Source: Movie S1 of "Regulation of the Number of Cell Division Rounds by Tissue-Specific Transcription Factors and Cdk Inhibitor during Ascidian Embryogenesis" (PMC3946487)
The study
The authors use embryos of the ascidian Halocynthia roretzi, which develop into tadpole larvae with few cells, to ask what sets the number of division rounds that cells of each tissue go through. Single identified precursor cells (blastomeres) can be cut out with a fine glass needle and cultured alone as partial embryos.

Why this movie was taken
It compares two tail muscle precursors, called B7.4 and B7.8, which belong to separate lineages. Both were isolated at the 64-cell stage and filmed together with a whole embryo; no drug or injection is mentioned for this recording. Left panel, labelled Whole: whole embryo. Middle panel, B7.4; right panel, B7.8: the isolated cells and their descendants. Transmitted-light (DIC) images, no fluorescent marker. One frame every 3 min for about 11 h, from the 64-cell stage to the tailbud stage; embryos are normally reared at 13°C. The authors add a "D" in the top-left corner when a division occurs. No clock or scale bar is visible in the frames checked.

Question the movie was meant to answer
When and how often do the isolated B7.4 and B7.8 cells and their descendants divide, and how do the two compare with each other and with the stage of the whole embryo?

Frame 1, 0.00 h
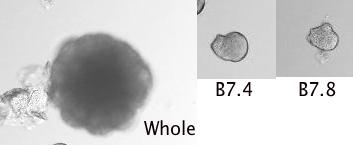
The ascidian embryo divides in a nearly invariant pattern, so single blastomeres can be identified and their descendants counted. B7.4 and B7.8 are posterior-vegetal precursors of tail muscle. In other work, such cells inherit maternal macho-1, a transcription factor that starts the muscle programme through Tbx6 and MyoD-type genes, so they form muscle largely without their neighbours. Lineage tracing in Halocynthia gives about eight muscle cells from each B7.4 and four from each B7.8, which implies three rounds of division against two. Isolation tests whether each lineage still times and counts its divisions, and stops, without the embryo around it; the whole embryo serves as the developmental clock.

At the start, the whole embryo is a compact ball, its scalloped edge formed by bulging blastomeres and its yolky interior too opaque to resolve single cells. It shows no neural folds or tail. Each isolate appears to be one cell, and no "D" mark is present. B7.4 looks larger than B7.8, so the two probably begin with different cytoplasmic volumes. B7.4 has a pointed lobe beside its rounded body and B7.8 is angular; these shapes probably remain from former cell contacts or the needle cut, though one still frame cannot exclude early cleavage in B7.4.

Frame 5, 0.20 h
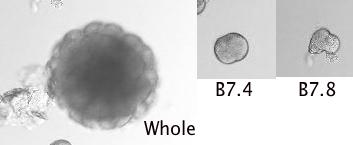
B7.4 relaxes into a nearly spherical single cell: its pointed lobe draws in smoothly, mostly within the first 6 min, and leaves no cleavage boundary. This corrects the earlier doubt: the lobe was not a cleaving daughter but a deformation, probably left by cell contacts or the needle. With no neighbours to adhere to, cortical actomyosin tension pulls the cell toward its minimum surface. Mitotic rounding would look similar, but no division follows yet.

B7.8 has not settled. Its outline keeps shifting and now has two rounded lobes with an indentation between them. Without a "D" mark or a visible partition, this is better read as a cortex still contracting unevenly, perhaps recovering from isolation, than as cytokinesis, though an early furrow cannot be excluded.

In the whole embryo, the outer blastomeres stand out as separate domes around the opaque yolky interior. They may be rounding before division, but a focus shift could contribute, so new divisions cannot be counted here.

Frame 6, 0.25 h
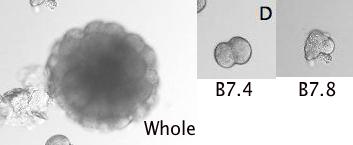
B7.4 completes most of its first cleavage in isolation: within 3 min, two shallow opposing dents deepen into a furrow that splits the sphere into two rounded cells pressed together, and the authors' "D" marks the division. Those dents were already faintly present at 0.20 h, so the preceding rounding was probably at least partly mitotic, not just relaxation after isolation as I favoured earlier. A furrow closing in from both sides fits an actomyosin ring positioned by the spindle, though neither is visible here. The cell thus enters and executes this division without neighbours. The daughters look slightly unequal, but tilt could account for that. If lineage tracing holds, this is the first of three rounds.

B7.8 has no "D". Its smooth lobe now stands out beside a larger granular body, but its outline remains irregular, so a furrow cannot be told from continued cortical deformation. The whole embryo shows no countable division.

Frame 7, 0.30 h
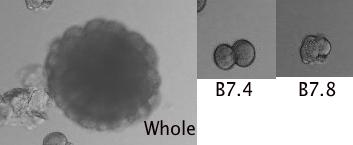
B7.4's two daughters are finishing their separation. The furrow between them has deepened on both sides, each cell has rounded up, and the pair now spans a longer axis with a narrower contact. This fits the last part of ring constriction, while cortical tension is still high and adhesion between the sisters is weak. Whether the membranes have fully sealed cannot be seen. The "D" is gone, so the authors count one division here, and this further rounding belongs to it rather than to a second round. The sisters still look slightly unequal.

B7.8 becomes more compact: its smooth lobe is drawn in against the granular body, and the pair shares a rounder outline. A furrow would be expected to deepen, so this argues against ongoing cytokinesis, and no "D" appears. The granular part resembles the broken cell material near the whole embryo, so some of it may be attached debris rather than B7.8 itself.

The whole embryo shows no clear change of stage; the overall darkening is illumination.

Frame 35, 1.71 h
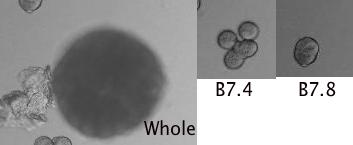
B7.4 completes its second division while B7.8 makes its first, so the two isolated lineages are now one round apart. B7.8 rounds up as a single cell by 0.75 h, elongates at 1.00 h and is two cells at 1.05 h, when the "D" appears, 0.8 h after B7.4's first cleavage. Its earlier lobes were therefore not cytokinesis. The delay may be a later intrinsic schedule, though slow recovery from isolation could contribute. Its daughters then flatten together into one ovoid, probably as interphase adhesion overcomes cortical tension; this is not a reversal of division.

B7.4's daughters first round apart, then press back together and overlap. One is already furrowed at 1.56 h while its sister is still elongating, and both are split at 1.61 h, when the "D" appears. The cycle lasts about 1.36 h, and the sisters cleave within about 3 min of each other, which suggests they inherited similar timing.

The whole embryo probably begins gastrulating. From about 1.26 h a dark oblique slit opens near the centre of the face in view, with a notch in the rim; a pale pocket beside the slit is sharpest at 1.5–1.6 h and shrinks to a spot at 1.66 h. In another ascidian, invagination starts in the vegetal endoderm soon after the 76-cell stage (PMC8718802). Focus shifts also change the view, so a deep cell boundary remains possible.

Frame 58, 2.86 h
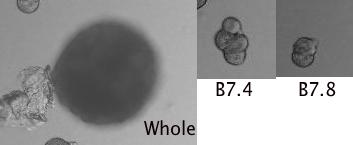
Both lineages spend most of this interval between divisions, and no new "D" appears. B7.4's four descendants pull together: they start as rounded cells in an open cluster, broaden their contacts, close the gap between them by about 2.3–2.5 h and then barely change. Cell–cell adhesion, probably cadherin-based, is likely overcoming cortical tension that has fallen since mitosis. The same rounding and flattening followed B7.4's first cleavage, so it appears to accompany each cell cycle. Overlap hides some borders, but I see no convincing third division.

B7.8's pair stays a smooth ovoid until 2.66 h, then a notch separates its two daughters by 2.86 h. They are probably rounding up before mitosis, though an early furrow in one cannot be excluded. They have gone about 1.8 h without a completed division, against about 1.36 h between B7.4's first two. This favours a longer intrinsic cycle over slow recovery from isolation.

The whole embryo stays round, with no visible folds or tail, and the slit seen on its surface earlier is no longer in view.

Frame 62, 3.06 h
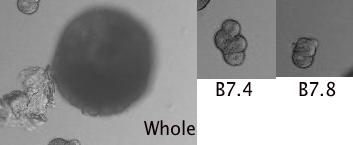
Both isolates stay between divisions: B7.4 remains four cells, B7.8 remains two, and no "D" appears. B7.4's descendants become slightly rounder, with clearer notches between them. This may be the start of mitotic rounding, but the change is small. They have now gone about 1.45 h since their second cleavage, just longer than the previous cycle of 1.36 h, so the third cycle is probably lengthening.

B7.8's pair keeps its notch, but the daughter with the side bulge becomes squarer while its sister stays rounded. The notch has not developed into a clear furrow, so cleavage was not under way at 2.86 h, although uneven rounding before mitosis remains possible.

The whole embryo shifts and probably rolls slightly relative to the stationary debris beside it, bringing finely bumpy surface cells into focus along one margin. Gastrulation could be altering its shape and balance, but no blastopore is resolved, so passive rolling is equally plausible.

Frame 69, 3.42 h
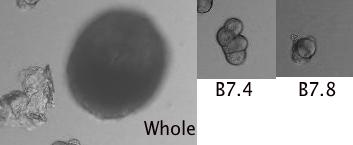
Both isolated lineages remain between divisions, and no "D" appears. B7.4's four descendants press more closely together: the end cell flattens against its neighbour by about 3.16 h, and their shared border then stays nearly straight. Adhesion is therefore still outweighing cortical tension, which argues against my suggestion at 3.06 h that mitotic rounding was starting. At about 1.8 h since their second cleavage, the third cycle is now clearly longer than the second.

B7.8 has probably tumbled rather than changed its cell number. Its two daughters lie side by side until 3.21 h; by 3.32 h one largely overlies the other, and by 3.42 h a rounded cell sits in front of partly hidden material. Loss of the sister cannot be excluded, and the front cell's roundness may be mitotic or just the end-on view.

The whole embryo keeps moving away from the debris. Nearby isolates shift too, favouring passive movement. A small crease on its surface at 3.42 h could be cell borders or part of the blastopore, but is too faint to stage gastrulation.

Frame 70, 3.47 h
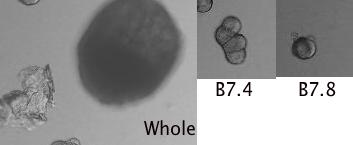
Neither isolated lineage divides in these 3 min, and no "D" appears. B7.4's four descendants keep their broad, flattened contacts, as expected of cells still in interphase. Their slightly softer borders are a focus change, not loss of membrane between cells.

B7.8 still shows one round cell in front of a partly hidden rim, with no furrow. The rim persists beside it, so the sister is probably still attached behind, which supports tumbling over loss, although the cell count cannot be confirmed.

The whole embryo makes a larger jump away from the stationary debris. It now presents a more angular outline, and a finely mottled surface of small cells shows over part of it. Such a change within 3 min is more likely to be rolling to a new face, with some refocusing, than tissue remodelling. The flatter sides could still reflect gastrulation already in progress, but no blastopore is resolved. The faint crease seems to have moved with the embryo, so it probably lies on its surface, but it is too indistinct to identify.

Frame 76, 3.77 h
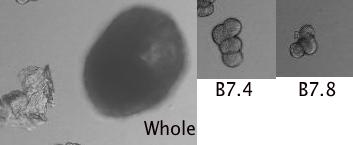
B7.8's lineage completes its second division, so both isolates have now divided twice. Two small rounded lobes are visible by 3.57 h, and the "D" follows at 3.62 h. The new cells then round apart, leaving at least three visible by 3.77 h, all about the same small size. The third is already daughter-sized, so both daughters of the first cleavage probably divided and a fourth cell is hidden, though this cannot be confirmed. With at least three cells, the sister was not lost at 3.42 h, and the front cell's roundness then may have been partly mitotic. This cycle took about 2.6 h, against 1.36 h for B7.4's second, supporting a slower intrinsic timer. If lineage tracing holds, B7.8 should now stop.

B7.4 stays at four cells, about 2.15 h after its second division. Its cells shift into a straighter row with slightly rounder ends, but show no furrow.

The whole embryo keeps drifting, and its pale surface area contracts to a small wedge with a sharp dark margin. This is probably the narrowing blastopore or a depression beside it, although rolling and focus could produce the same change.

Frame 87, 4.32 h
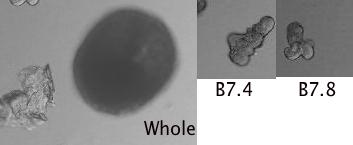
B7.4's lineage makes its third division, about 2.4 h after its second, and its four cells no longer cleave together. One end cell is already furrowed at 3.87 h. By 3.97 h, when the "D" appears, it and at least one other cell have become small round daughters, while the cell at the opposite end is still large and round. That last cell stretches at 4.02 h and is probably two cells by 4.07–4.12 h. The second round fell within about 3 min; this one spreads over at least 10 min, so the sisters' timers are drifting apart. About eight outlines can be traced at 4.12 h, the expected number, though overlap leaves the count uncertain. The daughters then press into an elongated group, probably as interphase adhesion returns.

This cycle is close to the 2.6 h before B7.8's second division, which corrects my reading of that interval as a slower timer peculiar to B7.8: both lineages may lengthen their cycles over the same developmental period. If lineage tracing holds, both have now finished dividing.

B7.8's cells spread apart into two rounded cells and an elongated body, with no "D"; that body could be two overlapping cells, so four remains unconfirmed.

The whole embryo becomes rounder and its pale patch shrinks steadily, with little change in the body's orientation, so a closing blastopore is more plausible than rolling. No folds or tail appear.

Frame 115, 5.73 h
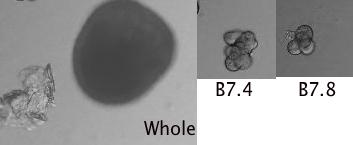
Neither isolated lineage shows a further division: both spend this interval repacking the cells they have, and no "D" appears. B7.4's group stays a long row until about 4.8 h. Its end cell then swings beside its neighbour and the row folds into a compact cluster, with at least six rounded cells visible. B7.8's open arrangement first lines up, then closes by 5.3 h into a tight group that barely changes afterward, with three clear outlines and probably a fourth cell behind. Adhesion is probably enlarging cell contacts while the cells slide past one another.

This is not yet proof that division has stopped. B7.8 is about 2.1 h past its second division and B7.4 about 1.8 h past its third, both still shorter than their preceding cycles.

The whole embryo loses its pale patch by about 5.3 h and becomes more asymmetric, with one flattened flank. That could be blastopore closure and early axis elongation, but rolling or focus could also explain it; no neural folds or tail are resolved.

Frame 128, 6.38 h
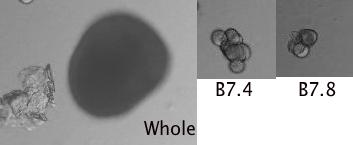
Both isolated lineages remain undivided while their cells rearrange; I see no new furrow and no "D". B7.8 is now about 2.75 h past its second division, just longer than the 2.6 h before it, so this is the first timing evidence that the lineage may have stopped, although another lengthened cycle would look the same. B7.4, about 2.4 h past its third division, has only just matched its previous interval.

B7.4's compact cluster loosens: one cell swings outward by about 5.93 h, then it and the opposite end cell round up and keep narrower contacts. Cortical tension is probably regaining ground over adhesion, as before mitosis, but cell sliding could also expose these cells. B7.8's group turns gradually after 6.03 h, bringing two rounded cells forward and partly hiding the others.

The whole embryo gradually becomes more oval as two opposing flanks flatten. Early axial elongation by cell intercalation is plausible, but slow rolling remains possible, and no neural folds or tail are resolved.

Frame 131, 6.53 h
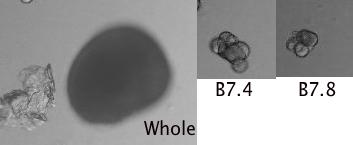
Neither isolated lineage divides; no furrow or "D" appears. B7.4's outlying cell tucks partly behind its neighbour, mostly by 6.48 h, and the opposite end cell shifts and softens in focus without cleaving. Because that first cell slides back into overlap rather than rounding further and splitting, my suggestion of returning pre-mitotic tension is weaker; rearrangement or a slight turn of the cluster explains these changes better. B7.4 is now about 2.55 h past its third division, just beyond its previous interval, and B7.8 about 2.9 h past its second. Both are consistent with arrest, though further cycle lengthening remains possible. B7.8 turns slightly, exposing a third cell's outline behind the front two.

The whole embryo swings abruptly between 6.48 and 6.53 h, too fast for tissue growth, so it probably rolled. Its flattened flank persists through the swing and looks faintly concave. That favours a real asymmetry of the body, perhaps early axis formation, over a focus effect, but no neural folds or tail are resolved.

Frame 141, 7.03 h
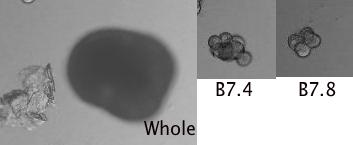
B7.8's descendants settle the open cell count: the group loosens and turns, mostly after 6.93 h, into four similarly sized rounded cells. The fourth cell was probably hidden before, since no furrow or "D" appears. Both daughters therefore divided in the second round, giving the four cells lineage tracing predicts. About 3.4 h without another division, against 2.6 h for the previous cycle, makes arrest more likely.

B7.4 also adds no division, about 3 h after its third. Two small cells come to lie side by side along its margin by 6.78 h, but this fits cells sliding into view rather than cleavage. At least six are clearly visible from this side, so this view cannot confirm eight.

The whole embryo keeps turning, fastest between 6.68 and 6.78 h, and shows a distinct concave flank beside a blunt lobe. The concavity persists through the turn, so body shape is really changing, probably as the axis elongates and the tail region begins to set apart, although turning improves the profile. The lobe cannot yet be confirmed as tail.

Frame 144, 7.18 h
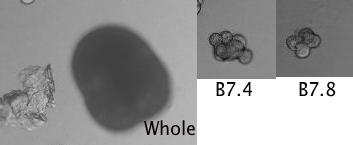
Neither isolated lineage divides: no furrow or "D" appears, and their cells only shift against one another. B7.8's four descendants stay distinct as one edge cell swings slightly outward, leaving a looser, cross-like group. They keep rounded outlines and narrow contacts without cleaving about 3.5 h after their second division, so roundness alone does not signal mitosis here. In B7.4, the dark overlapping middle opens into separate rounded outlines by 7.18 h, probably through sliding or slight turning. These were most likely hidden cells, not new ones. At least six are visible, perhaps seven; eight remains unconfirmed. At about 3.2 h past its third division, arrest is increasingly likely for B7.4 too.

The whole embryo turns mostly in the plane of view, fastest after 7.13 h. Its concave flank and a faint pale spot travel with it, supporting a true body feature, though the concavity looks shallower at the end, probably from added tilt. The body is clearly longer than wide, consistent with axis elongation, but no distinct tail is resolved.

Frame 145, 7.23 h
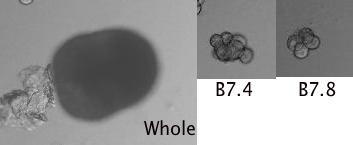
Neither isolated lineage divides in these 3 min: no furrow or "D" appears. B7.8's four descendants draw slightly closer as the edge cell that had swung outward slips partly behind its neighbours. This reverses the looser arrangement at 7.18 h, so that change was cell jostling or a slight turn rather than a lasting loss of adhesion. B7.4's cluster keeps essentially the same arrangement, including its outlying round cell, and its count remains unresolved.

The whole embryo swings its long axis through a large angle and comes to rest near or against the debris, far too fast for growth, so this is passive turning. The new view shows shallow indentations on two roughly opposite flanks, giving a faint waist between two broad lobes. The earlier concavity probably corresponds to one of them. This waist could be the first separation of trunk from tail region as the axis elongates, but tilt could produce the second dent, and neither lobe is yet identifiable as tail.

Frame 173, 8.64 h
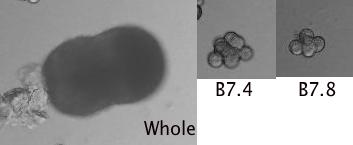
The whole embryo is now clearly remodelling its body. Over 1.4 h, with little further turning, it lengthens by nearly a fifth while the waist narrows and both flank indentations deepen gradually. This slow, sustained change confirms the waist as a real feature and makes tilt an unlikely cause of the second dent. Trunk and tail regions are probably separating as the embryo enters the early tailbud stage. In other ascidian work, notochord cells intercalate to drive such elongation, but those cells are hidden here. The lobe away from the debris is now the denser one, so it may hold the yolky trunk, but density alone does not settle which lobe is tail.

Neither isolate divides; no furrow or "D" appears. B7.8 keeps four cells about 5 h after its second division, and B7.4 is about 4.7 h past its third. Both have waited roughly twice their preceding cycle, so arrest now outweighs simple cycle lengthening, and it occurs without the rest of the embryo. B7.4's cells slide apart, exposing a previously hidden cell at the margin between 7.68 and 8.19 h. Seven are clear at about 8.0–8.2 h, and a second outline within the central mass is probably the eighth.

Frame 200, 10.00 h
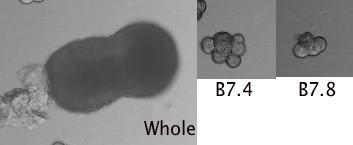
The whole embryo continues to form its tailbud shape: the waist sharpens from both sides, and the body lengthens by roughly another 5–10% in 1.4 h without a jump. The lobe next to the debris becomes narrower, paler and flatter-sided, while the other stays round and dense. The narrowing lobe is probably tail and the round one trunk, since convergence in the tail would lengthen and thin it, but no notochord or sensory pigment confirms this.

Both isolated lineages remain arrested by every available sign; no furrow or "D" appears. B7.8 is now about 6.4 h past its second division and B7.4 about 6 h past its third, well over twice their preceding cycles, so a merely lengthened cycle is increasingly unlikely. B7.8's two cells on one side slide into overlap after 8.84 h and share an ovoid outline by 10.00 h, probably through adhesion or turning rather than fusion or loss. B7.4's cluster slowly turns and repacks, fastest after 9.74 h, with six or seven cells visible.

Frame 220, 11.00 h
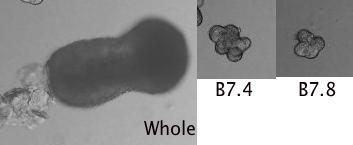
The whole embryo reaches a clear tailbud form as its tail region lengthens and thins. The body grows by about another 6–7%, steadily through the hour, while the probable tail narrows by a similar fraction and the round trunk keeps its width. Narrowing with lengthening in one region fits convergent extension, in other ascidians driven largely by notochord intercalation. Two pale bands now run along the flanks of the tail on either side of a darker axial strand. This is the layout expected of tail muscle flanking the notochord (in Ciona, PMC1934933), which supports calling this lobe the tail, though single cells are not resolved.

Both isolates stay undivided, with no furrow or "D". B7.8 is about 7.4 h past its second division and B7.4 about 7 h past its third, roughly three times their preceding cycles, so both have very probably stopped. B7.8's group turns after 10.65 h and again shows what look like four outlines, supporting overlap rather than fusion. B7.4 repacks, with at least six cells visible. The lineages thus make two and three rounds respectively without the embryo, and the two final "D" marks fall within about 20 min, long before the tailbud forms.

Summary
Tail muscle precursors carry their own division programme: once isolated, each lineage divides a limited number of times and then stops. B7.4 rounds up and cleaves at 0.25 h. Its two daughters divide almost together at 1.56–1.61 h, and a third, less synchronous round runs from 3.87 h to probably about 4.1 h. B7.8 divides first at 1.05 h and again at 3.57–3.62 h. Cells generally round up around cleavage, then flatten together, probably as cortical tension falls and adhesion takes over. Afterwards the descendants slide and repack but make no visible division up to 11.00 h. In other work, inherited macho-1 starts the muscle programme in these lineages, which could explain this autonomy, although no molecule is visible here.

The whole embryo is compact at first. A slit and pale pocket open on its surface at about 1.3–1.6 h, probably the start of gastrulation, and a pale wedge shrinks between about 3.6 and 5.3 h, probably as the blastopore closes. Its body becomes asymmetric by about 5.7–7 h. A waist deepens from 7.23 h, and the tail region lengthens and narrows into a tailbud form by 11.00 h, with pale flanks beside a darker axial strand.

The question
B7.4 makes three division rounds and B7.8 makes two, so the movie answers the main comparison clearly, for one isolate each. "D" marks and new cells at 0.25, 1.61 and 3.97 h show B7.4's rounds, and those at 1.05 and 3.62 h show B7.8's. Four B7.8 cells are distinct at 7.03 h. B7.4 shows about eight outlines at 4.12 h and at least seven at about 8.2 h, so eight is likely but not certain. Arrest is very probable, with no division for about 7 h. Staging is approximate. Scaling another ascidian's timetable (PMC8718802) from the 64-cell stage to the first trunk–tail separation puts gastrulation onset near 1.3 h and the late gastrula near 3.5 h, matching the surface changes. Both lineages therefore probably finish around the late gastrula, before any waist or tail appears. In Ciona, muscle cells last divide at the neurula stage (PMC1934933).

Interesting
1. Both lineages make their last marked division within about 20 min, despite different round numbers. B7.4's cycle lengthens from about 1.4 to 2.4 h, and B7.8's only measured cycle is 2.6 h. A shared developmental timer, with B7.4 simply starting 0.8 h earlier, could explain this, as could separate counters. Confidence is high for the marked times and low for the cause. Delaying one cycle reversibly, or disrupting Tbx6 or Cdk inhibitors, would test whether time, round number or muscle fate sets the stop.

2. B7.4 is roughly 15–20% wider than B7.8 when each is round, so about 1.5–1.8 times its volume; split into eight and four, the final cells would be similar in size, and they look so. A size or nucleus-to-cytoplasm threshold might contribute. Confidence is low because the cells overlap and B7.8 carries debris. Removing cytoplasm before the first division and measuring volumes in three dimensions would test it.

3. Arrested cells keep changing contacts and sometimes round up without dividing (about 7.0–7.2 h). Adhesion and cortical tension may vary independently of mitosis. Confidence is moderate that the cells repack and low on the mechanism, since turning contributes. Membrane and myosin imaging with cadherin or myosin inhibition would test it.

